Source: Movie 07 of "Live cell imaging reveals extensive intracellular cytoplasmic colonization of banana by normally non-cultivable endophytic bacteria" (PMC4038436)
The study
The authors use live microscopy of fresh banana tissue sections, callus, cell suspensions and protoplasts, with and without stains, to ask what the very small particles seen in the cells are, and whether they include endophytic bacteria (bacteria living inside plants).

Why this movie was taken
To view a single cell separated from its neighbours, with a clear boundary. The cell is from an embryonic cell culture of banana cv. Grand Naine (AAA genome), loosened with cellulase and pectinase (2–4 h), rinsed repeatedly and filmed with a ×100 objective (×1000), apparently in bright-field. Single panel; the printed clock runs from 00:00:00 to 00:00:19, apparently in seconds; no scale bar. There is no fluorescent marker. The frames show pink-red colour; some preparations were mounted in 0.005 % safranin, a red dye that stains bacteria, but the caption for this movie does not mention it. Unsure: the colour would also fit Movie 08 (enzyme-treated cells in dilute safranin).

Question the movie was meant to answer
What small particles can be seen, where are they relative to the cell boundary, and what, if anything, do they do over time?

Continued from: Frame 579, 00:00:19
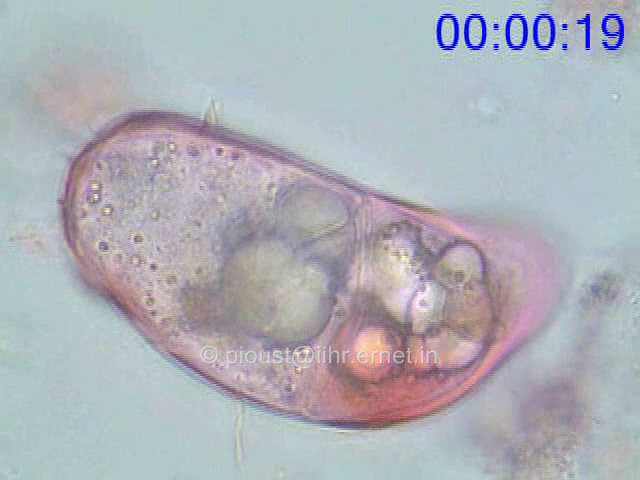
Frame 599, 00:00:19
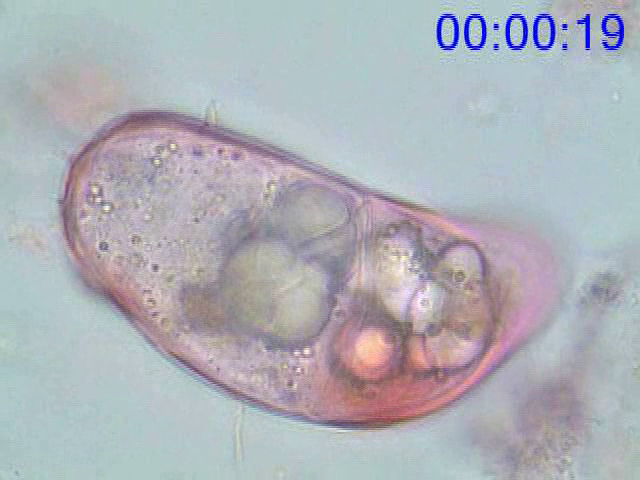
The cell keeps its particles and compartments in place over this last fraction of a second, so there is still no sign of streaming, swimming or division. Near the rounded end, close pairs keep their spacing as their centres brighten, and the ringed bead beside the partition holds its position. The short row of bright beads under the larger pale body is not a new gathering, since the fading caption overlay had partly hidden it. They are probably droplets or vesicles in the cytoplasm around that body, though attached bacteria would look alike.

A faint oblique line across the larger pale body becomes clearer where its lobes meet. I would now read my "larger body with rounded lobes" as possibly two or more vacuoles pressed together, with a thin sheet of cytoplasm between them; a surface fold is the alternative. At the stained end, the dense sphere's bright centre narrows inside a darker collar while its surroundings stay still, which suggests refraction at a new depth rather than contraction.

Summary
A plant cell's wall holds its shape, while membranes and cytoplasm partition its contents and set how freely small bodies can move. Here a cell, or possibly two joined sister cells, kept this organisation for 19 seconds. One half held many small refractile particles beside large pale bodies. Across a persistent partition, the strongly coloured half held foam-like, probably vacuolar compartments and a dense sphere.

Focus moved one way until about 00:09 and then returned: the sphere's bright centre at 00:00 became an even disc at 00:05–00:10, then came back by 00:19. The compartments also regained their earlier outlines, so their apparent changes were mostly optical. The particles did change. When the same depth was seen twice, the coloured half looked alike, but the particle pattern had partly altered after 2 seconds and was largely different after about 6 seconds or more. Typical movement was a quarter to a third of a particle diameter per second, with squared displacement growing in step with time and no preferred direction. That is slow diffusion. I saw no convincing streaming, swimming or division.

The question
The movie answers this partly. Small round particles lie within the outline, apparently in a curved peripheral layer. The sharp ones form a compact central patch when focus is near one surface (00:08–00:09) and move out to the boundary at the other extreme (00:19), leaving the middle comparatively empty. Others lie beside the compartments and beneath the dense sphere (00:05, 00:14). Absolute depth and size are not measured.

They diffuse slowly in one half and stay fixed, within the movement of outside debris, at the coloured end. Most appearances and fading come from focus. The movie does not identify them: non-motile bacteria, lipid droplets, vesicles, small plastids and starch granules all remain possible. Colour does not decide it, since safranin use is unconfirmed and surrounding cytoplasm can tint refractile bodies.

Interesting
First, the partition meets the boundary on both sides and coincides with a sharp change in colour. It may be a cross wall between two sister cells, one more injured and permeable. I am moderately confident of the wall, less so of the injury. Calcofluor would show wall cellulose; fluorescein diacetate with propidium iodide would test viability on each side.

Second, particles are less mobile in the coloured half. Its cytoplasm may be coagulated, or its particles attached to membranes. Dye could contribute: in grape cells, strong safranin stopped most particle movement while weak safranin did not (PMC7912260). I am fairly confident of the difference, not of its cause. Tracking at fixed focus, with killed cells and an actin inhibitor as controls, would separate thermal from actin-driven movement.

Third, the curved layer probably is cortical cytoplasm around a vacuole. The space between wall and plasma membrane, where bacteria were reported in banana shoot tips (PMC4455319), is the alternative. My confidence in a peripheral layer is moderate. Membrane and tonoplast markers in a confocal stack, with DAPI, iodine and a lipid stain, would place and identify the particles and the dense sphere.

